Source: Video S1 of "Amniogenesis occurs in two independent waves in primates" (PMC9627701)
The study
The authors reanalyse single-cell RNA data from primate embryos and use human pluripotent stem cells, taken at different points between the naive and primed states, to model how the epiblast differentiates around implantation.

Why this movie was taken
It is part of the first description of how partially primed cells respond to differentiation medium. Embryo-derived HNES1 naive cells were moved towards the primed state (3 days in the standard set-up), replated as single cells on Geltrex-coated plastic and cultured in "AP" medium: N2B27 with A8301 (ALK4/5/7 inhibitor, blocks TGF-β/NODAL signalling) and PD0325901 (MAPK pathway inhibitor). Single panel, grey transmitted-light image, apparently bright field on a Nikon Eclipse Ti-E; no fluorescent marker. The printed clock gives the duration of differentiation, apparently h:min:s, from 59:00:00 to 65:50:00; 42 frames, so about 10 min apart. No scale bar is visible and the scale is not stated.

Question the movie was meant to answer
How do the shape and arrangement of the cells in the culture change, if at all, during this part of the AP treatment?

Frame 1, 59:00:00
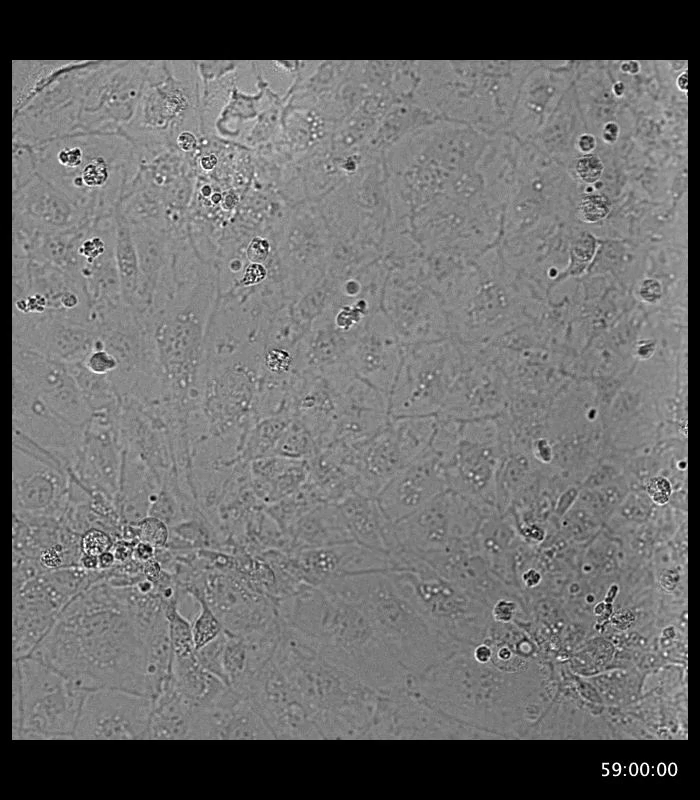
These are human pluripotent cells leaving pluripotency after about two and a half days without two of its supports. In the primed state, NODAL/activin signalling through ALK4/5/7 sustains the pluripotency network and FGF-MAPK signalling contributes; AP medium blocks both. From other work, naive cells under similar inhibition can become trophectoderm, whereas more advanced cells have lost much of that competence and may take amnion-like or neural routes. The experiment asks what partially primed cells do, read here only through shape, since no marker reports identity.

The cells have already spread into a thin, nearly confluent epithelium-like sheet. Many are broad and polygonal, meeting along fine straight borders, with granules and vesicles clustered around faint nuclei. This is unlike the compact, domed colonies typical of naive cells, so much of the change in shape probably came before filming. The sheet is uneven: very wide cells lie beside smaller ones, a few narrow, more contrasted cells sit near the lower-left clump, and a small gap remains near the upper edge. Rounded, granular bodies on the sheet are probably dying cells and fragments, though some could be rounded living cells. The next hours should show whether the sheet still spreads, divides or rearranges.

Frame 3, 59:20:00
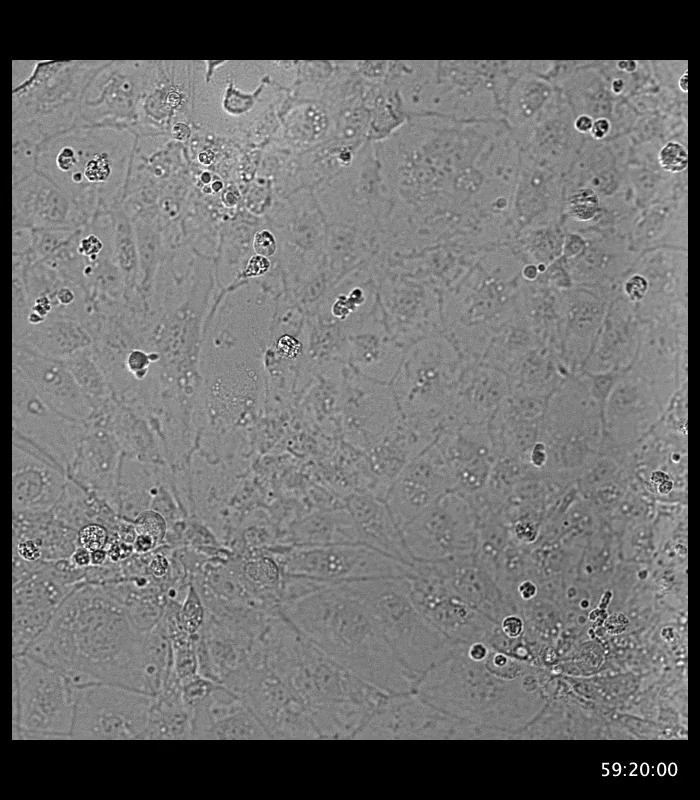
The sheet is nearly confluent but not static: its cells are still spreading, pulling and changing contacts within 20 minutes. At the upper-left corner its free margin advances steadily outward, probably by actin-driven protrusion into open space, although retraction of an unseen neighbour could contribute. At the small upper gap the opposite happens: a ragged, broad cell edge draws in to a compact, concave body with pointed attachments, which suggests contraction between adhesions rather than closure.

Inside the sheet, the narrow, contrasted cell to the upper right flattens and loses its sharp outline, while the two forked cells below the lower-left clump draw together. Left of centre, a broad, thin area loses much of its granular texture and gains a fine, arched border by 59:20, so cells there are thinning, withdrawing or leaving the focal plane. Such turnover of contacts fits a motile epithelium-like layer, but does not reveal fate.

Several rounded bodies travel independently over the sheet, so these are weakly attached. One left of centre acquires blunt protrusions, consistent with blebbing in a dying cell, though not proof of it. No division is clear.

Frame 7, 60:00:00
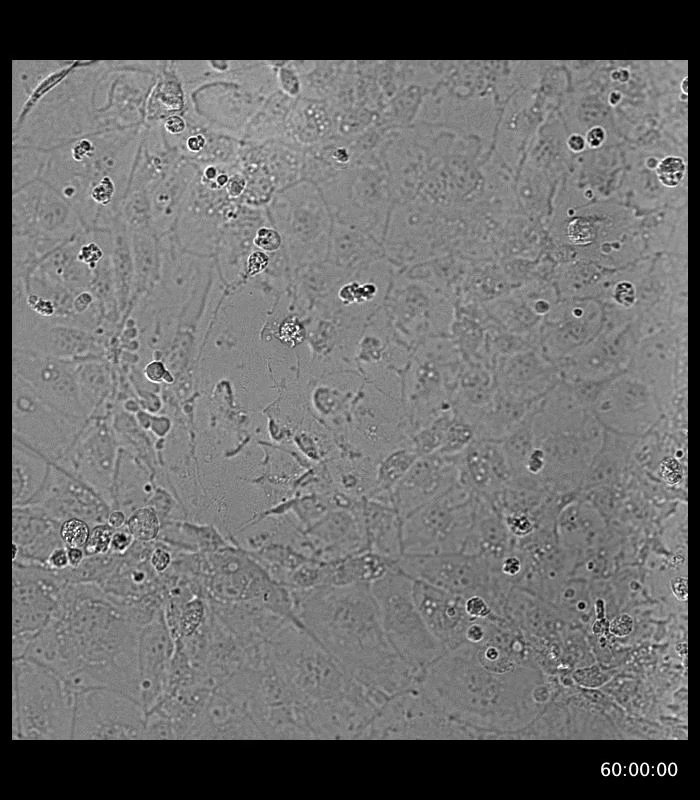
The cells in focus left of centre pull aside: over these 40 minutes their granular material contracts and a smooth area widens in its place. Ragged edges gather between 59:30 and 59:50; by 60:00 the area is crossed by fine threads, probably retraction fibres, with dense, concave remnants along its lower right. Actomyosin tension exceeding adhesion is a likely cause; local cell death could also contribute. Smoothness does not prove bare plastic, because very thin cells give almost no contrast in transmitted light, so this may be a tear or an area still roofed by thin cells. To the left, elongated cells break into rows of rounded lobes, consistent with blebbing or fragmentation.

Elsewhere contraction is reversible. A string of cells at the upper right narrows and thickens by 59:40, then flattens again; a pair right of centre peaks about 10 minutes later. The contracted cell in the upper gap re-spreads as a broad, smooth-edged lamella, so its earlier contraction was a passing phase. The upper-left margin also reverses, condensing into a spindle inside the corner. Below the smooth area, cells align into a thicker band, possibly bearing tension. Pulsing contractility says nothing about fate, and no division is clear.

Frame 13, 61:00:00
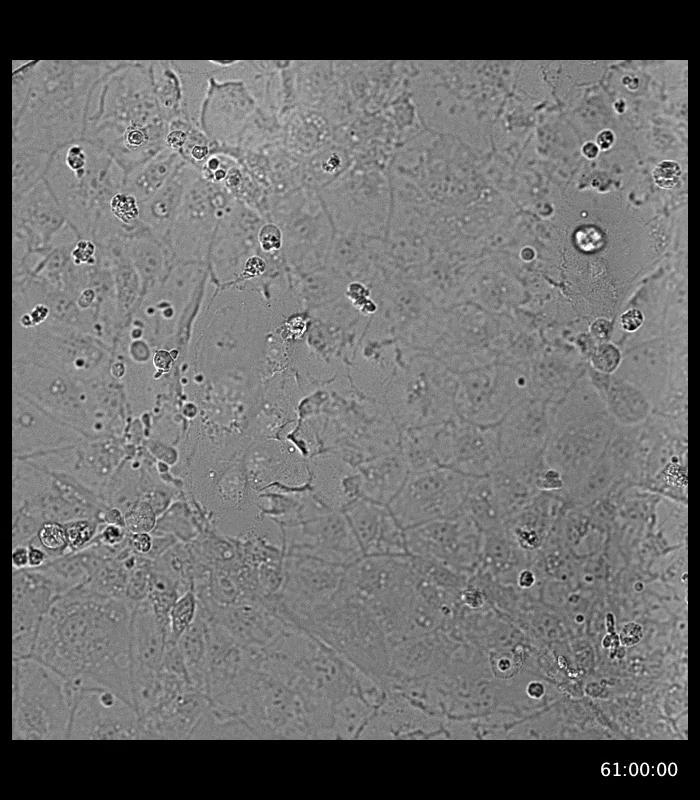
The smooth area left of centre is probably roofed by thin cells that are starting to lift. From about 60:10 a granular cell centre, and by 60:40 two nuclei, fade in where they stand; no spreading edge is seen crossing the area, and a fine, straight cell border inside it holds its place from 60:10 to 60:30. Many of the nuclear granules look bright, whereas nucleoli in the attached sheet look dark, as expected for cells slightly above the focal plane. Some spreading by neighbours cannot be excluded. Below the area, the thick band flattens back into polygons, suggesting that tension relaxes, while dense cells inside the margin still pull into concave, pointed edges.

At the upper right, a granular cell compacts as surrounding edges turn ragged by 60:20, then becomes a bright sphere by 60:50, with fine radial traces probably left by retraction. This could be mitotic rounding or detachment before death; no division has followed yet. Nearby cells also dome up.

The lobed rows at the left margin of the area separate into scattered bodies, strengthening the case for fragmentation. The cell at the upper gap contracts again, confirming repeated spreading and retraction.

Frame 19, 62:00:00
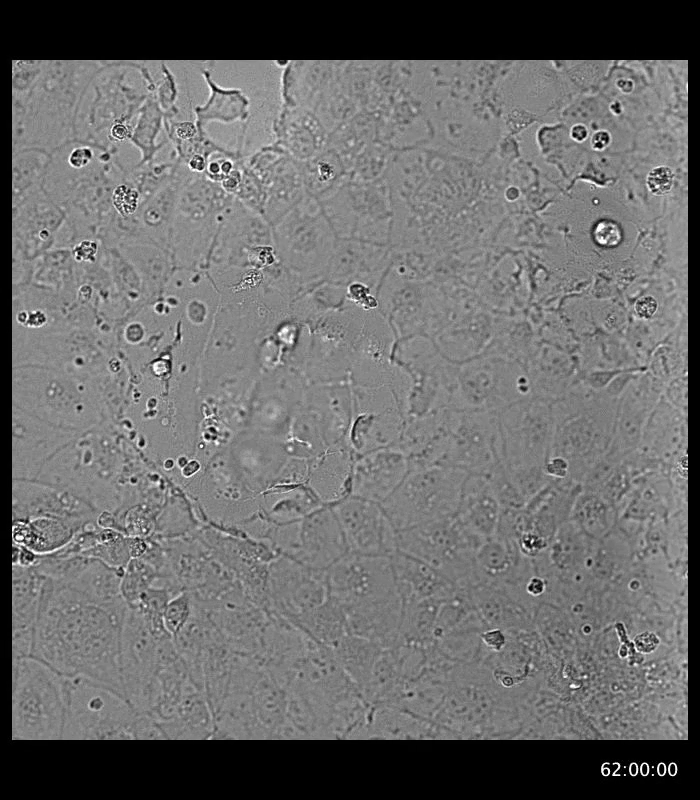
The sheet keeps contracting around the smooth area left of centre while the thin cells over it rise. The lower margin peaks at 61:10 and draws into a long, beaded rim by 62:00, and dense cells on the right recede into concave edges. This could be simple retraction or a shared actomyosin cable; shape alone cannot decide. From about 61:30 two nuclear regions within the area blur and brighten, although a small cluster of dots nearby stays sharp and fixed, so these cells have probably moved up while the focus held. The slender cell to their left shortens after 61:40 into a compact body with a beaded trail, suggesting collapse.

The upper-gap cell contracts to a small concave star, its deepest retraction so far. At lower centre, by contrast, cells narrow at 61:10 and flatten again by 61:50, another reversible pulse.

The upper-right sphere remains undivided after 70 minutes as surrounding edges curl back, making ordinary mitosis less likely, though prolonged mitosis remains possible.

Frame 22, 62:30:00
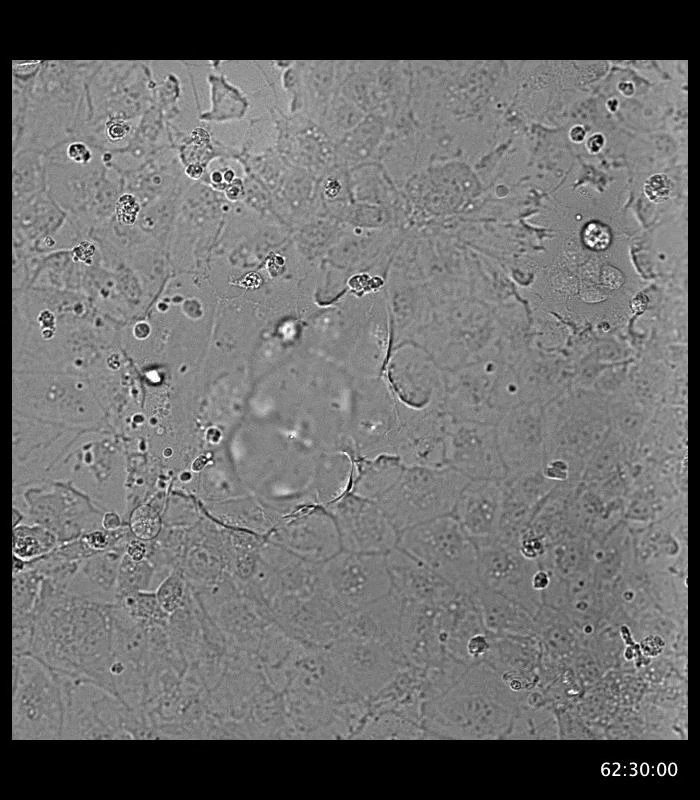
The thin cells over the left-of-centre area swell up and away from the substrate. A smooth, rounded swelling below the bright body at 62:10 grows by 62:30 into large, overlapping, out-of-focus outlines in which nuclei and borders no longer show clearly. Fluid trapped beneath or between cells could inflate them like an epithelial dome, but giant blebs or swelling before death are also possible. Around them, the right margin draws into a long, concave arc by 62:10, and a small cell contracts to a star at 62:20 that is no longer recognisable by 62:30. The slender cell at left ends as a bright, rounded body, strengthening the case for collapse.

At the upper right, the opening widens while a cluster of granular, rounded compartments emerges below the sphere. They may be small cells or nuclei in one thin, multinucleate cell. The sphere stays undivided after 100 minutes, and fine lines fan out between this opening and the swelling, suggesting that tension spans the intervening sheet.

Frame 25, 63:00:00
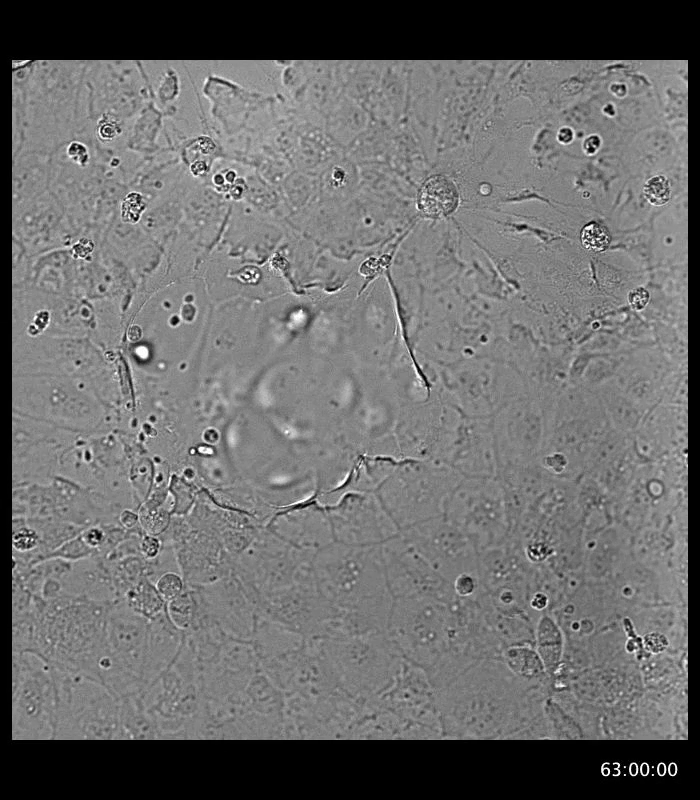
Single cells now contract within about ten minutes and pull the sheet into new lines of tension. Between the swelling and the upper-right opening, a broad, flat, granular cell condenses into a sphere by 62:40 and stays round, while taut threads, probably retraction fibres or stretched neighbours, converge on it. Contraction fits best; mitotic rounding remains possible, without visible division. Paired oval cells also become distinct at lower left and lower right: they may be contracting neighbours or daughters, but I see no division that produced them.

Around the left-of-centre area, the curled right margin pulls into a straight, taut rim, while a smooth, convex edge appears at upper left, suggesting that a thin cell there is spreading or beginning to lift. The swellings persist for 30 minutes without collapsing, which favours a fluid-filled dome over ordinary short-lived blebs, though not over slow swelling before death.

The older upper-right sphere turns dark and granular, still undivided, making death likelier. Nearby the compartments flatten, and the upper-gap cell spreads again.

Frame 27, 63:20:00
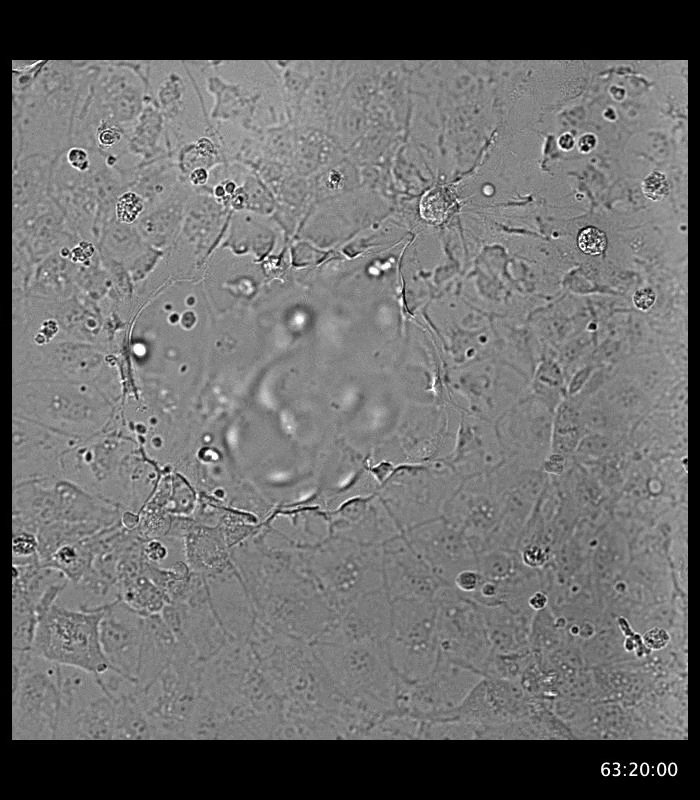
A large lower-left cell probably enters mitosis. Its broad, granular nucleus gives way between 63:10 and 63:20 to sharp dark rods and clumps, as condensing chromosomes would look, while the cell draws in to a concave polygon still anchored at its corners.

The tension around the left-of-centre swelling is redistributing. The taut right rim splits by 63:10, and its cells draw back so that by 63:20 a finer, curved edge bounds a rounder area. Along the upper margin, cells pull into concave arcs between pointed attachments, joined by a taut line toward the contracted sphere, which stays undivided after 40 minutes and gains another strand on its far side.

The swellings inside keep nearly the same shape. The paired body beside the upper right margin becomes bright and blurred by 63:20, probably lifted above the focal plane; a rising dome could carry it, but so could simple detachment.

Elsewhere contraction comes and goes. Both oval pairs lose their smooth outlines and flatten back into the sheet, which fits a contraction pulse, although re-spreading daughters of an unseen division would look similar. The upper-gap cell retracts again, and cells right of the swelling narrow into a column.

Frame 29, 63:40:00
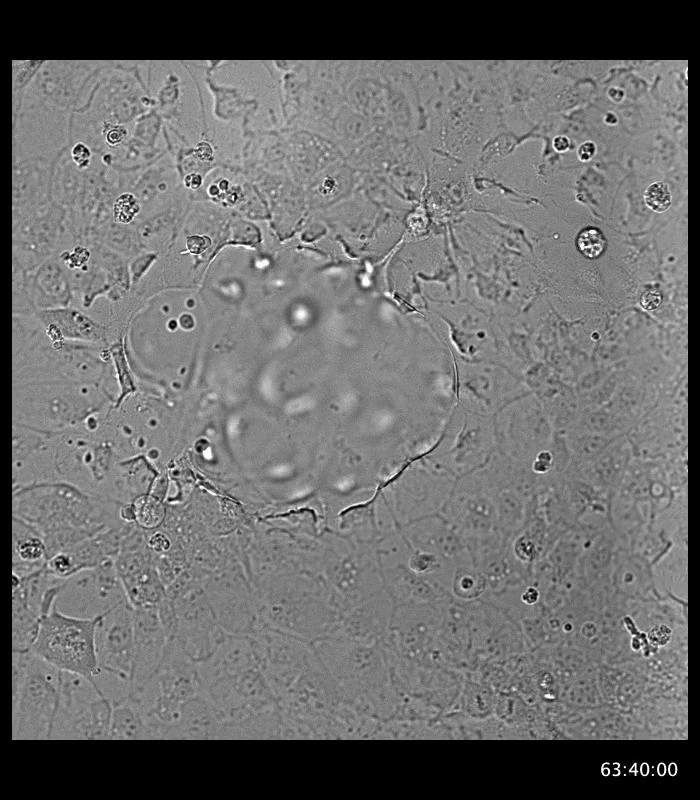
The sheet is most likely inflating into a fluid-filled dome. The right and lower margins push outward into one smooth, convex rim, and a second rounded lobe sharpens at left. A body on the upper margin, in focus at 63:20, turns bright and blurred from 63:30, as if the cells beneath were lifting it. In other epithelia, ion transport drives water beneath a sealed sheet and peels it off the substrate (PMC10690596); that could be happening here, though transport is not shown and does not identify amnion.

At lower right, a cell divides. It carries a single dark bar at 63:30, as a metaphase plate seen edge-on would look, and by 63:40 two parallel bars lie well apart, each in its own small cell. Chromosome separation and cleavage thus fit within about ten minutes, and some cells are still cycling. The large lower-left cell, by contrast, keeps its dark clumps unseparated.

The contracted sphere gives way to a smaller round body beside a flatter granular one: partial re-spreading or division. Another cell rounds up at the dome's lower left, while the column of narrowed cells at right flattens.

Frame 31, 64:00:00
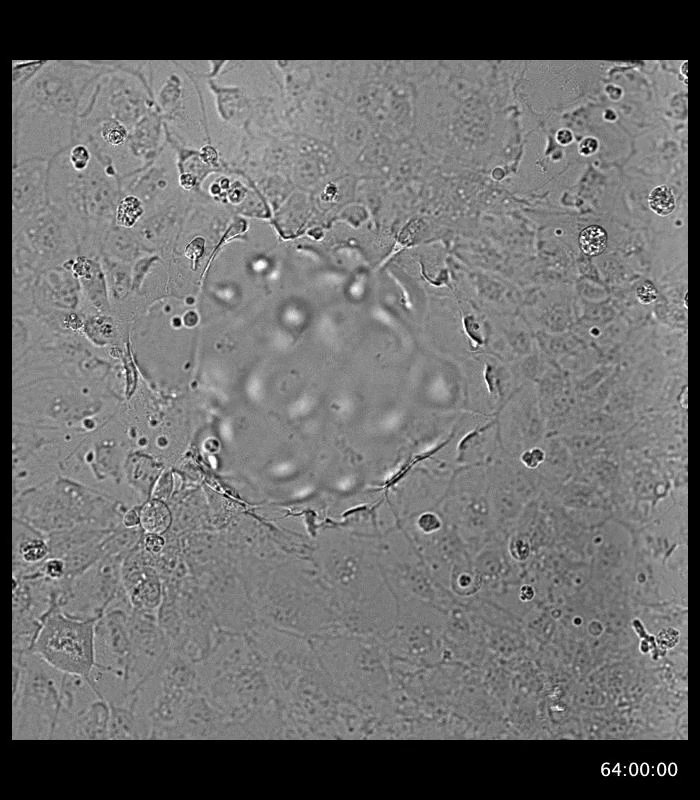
The dome frees itself from the cells at its right base rather than widening much. The continuous right rim breaks by 63:50 into separate, concave cells that draw back outward, while the blurred dome wall stays close to where it was at 63:40. A granular body that was at the edge at 63:40 now blurs inside the dome, as expected if it is lifted above focus, so local peeling does continue. Rounded outlines also bulge past the upper margin. The many spaced bright blurs inside are probably nuclei or thick cell centres, which favours a multicellular, fluid-filled dome over one giant bleb. The lower rim holds, so attachment fails locally.

The formerly contracted sphere stretches into a teardrop anchored to the dome by a stalk and then flattens, so re-spreading under tension now looks likelier than division. The threads fanning around it largely disappear, and thin cells seem to cover much of the upper-right opening, suggesting local relaxation or re-spreading there. The two new lower-right cells no longer stand out from 63:50, as daughters flattening back into the sheet would not. At lower left the large cell's dark figure gathers into a rough band, still undivided after 40 minutes.

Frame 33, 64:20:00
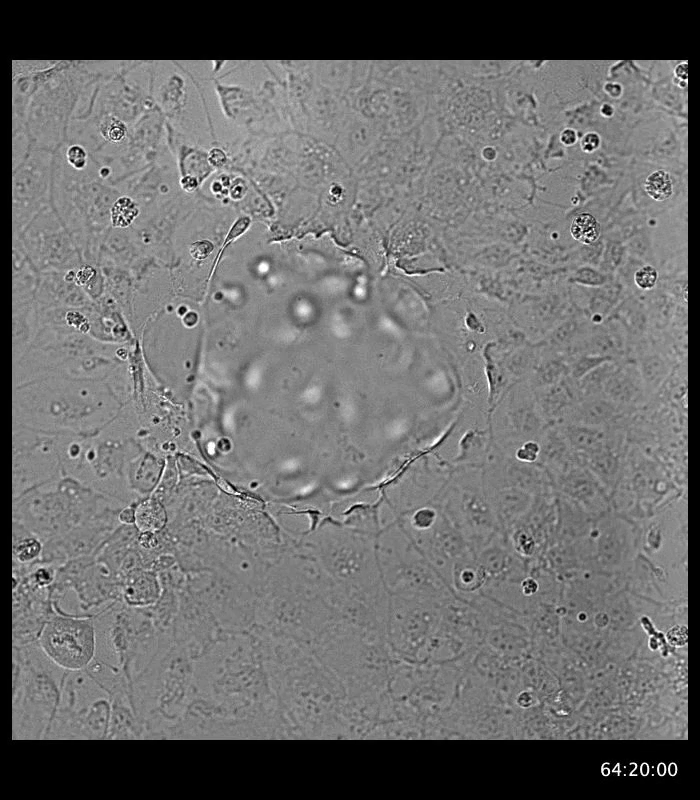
The dome stops growing and reshapes at its base, as if fluid pressure, wall tension and adhesion were near balance; its footprint stays within about 5% of that at 63:40. Its blurred cell centres keep almost the same arrangement, so the same cells probably remain lifted. On the right, the separated cells largely stay outside while a smooth, curved dome edge becomes clearer inside them; peeling there has not continued. The left lobe draws in slightly, and its boundary with the main dome gains folded outlines nearer focus, hinting at local slackening or fluid redistribution. Along the upper margin, pointed attachments merge into one scalloped rim, while the stalked teardrop cell finishes spreading, supporting re-spreading over division.

At lower left, the large mitotic cell rounds up by 64:20, and its chromosomes form an irregular, bent band at its centre. An hour after the dark figure first appeared they have not separated, so this mitosis is slow beside the lower-right one, probably because its chromosomes do not align on a single plate. At the upper right, thin cells continue to cover the opening, leaving branched, retracted remnants.

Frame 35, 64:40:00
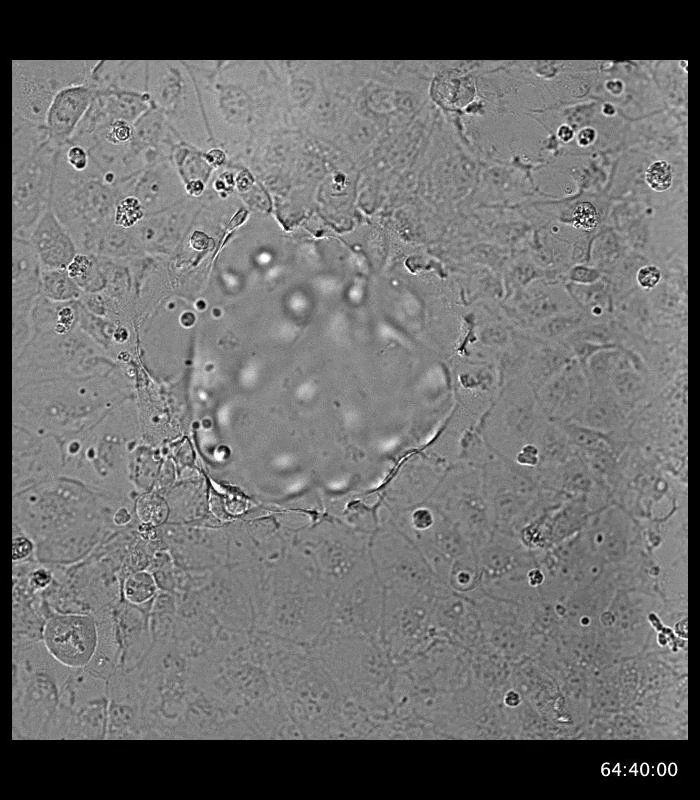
The dome holds its size while the cells anchored around its base keep pulling away. The blurred cell centres barely move, so the lifted cells probably remain sealed together. At the upper margin, however, attached cells draw back into deeper, pointed arcs from 64:30, exposing a smooth dome edge inside them; on the right, marginal cells shrink into isolated remnants. These cells therefore seem to be retracting around the dome rather than carrying its wall outward.

The large round cell at lower left now shows a sharper, branched dark figure. This strengthens the case for condensed chromosomes, probably before or at metaphase; the branching could reflect incomplete alignment or a multipolar spindle, but no separation has occurred.

Contraction also returns elsewhere. At the top, a granular cell rounds up by 64:30, and by 64:40 a smooth opening bordered by fine strands lies beside it, so the covering there was temporary. Another cell rounds against the dome's lower-left rim at 64:30, then compacts along it.

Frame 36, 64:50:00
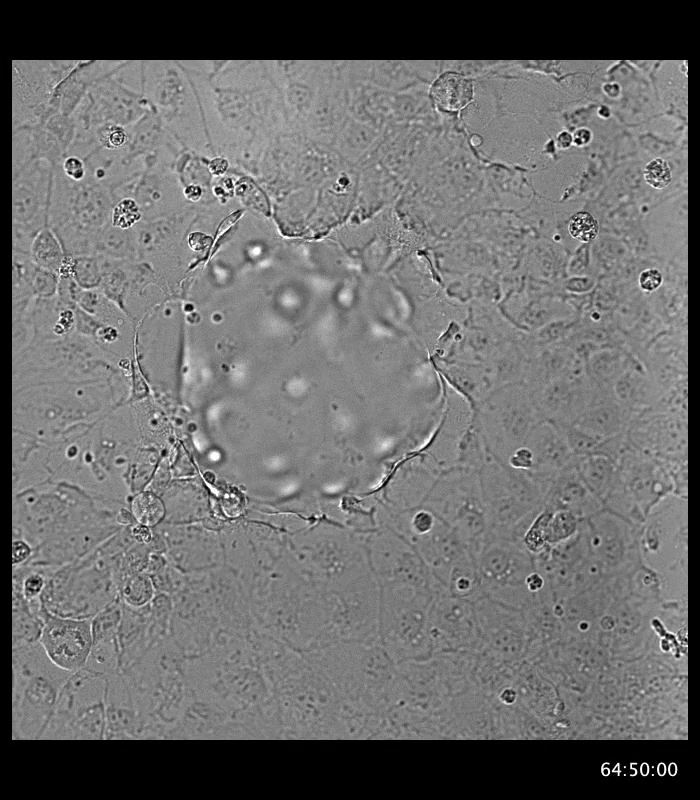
The large lower-left cell separates its chromosomes in three directions. The branched dark figure of 64:40 is replaced at 64:50 by three distinct dark masses arranged around a clear centre, as expected for anaphase on a tripolar spindle, about 90 minutes after the chromosomes first condensed. The cell turns slightly angular but has not yet cleaved. Cells that have doubled their genome and centrosomes are known to divide this way (PMC3208627), which could explain this cell's great size; ploidy is not shown here.

The dome is being drawn sideways over its base rather than growing. Most of its blurred cell centres shift slightly toward the left lobe while keeping their arrangement, and the right wall draws in. A taut strand now forks from that wall to the sheet outside, while the lower rim barely moves, so uneven adhesion or wall tension probably tilts a still-sealed dome. Along the upper margin, the pointed arcs merge into a smoother rim, as if tension were being shared between neighbouring cells.

At the top, the opening extends behind a curled, retracting edge as the granular cell beside it stays round. Contraction elsewhere still comes and goes: the upper-left oval cell flattens while a lower-right pair sharpens.

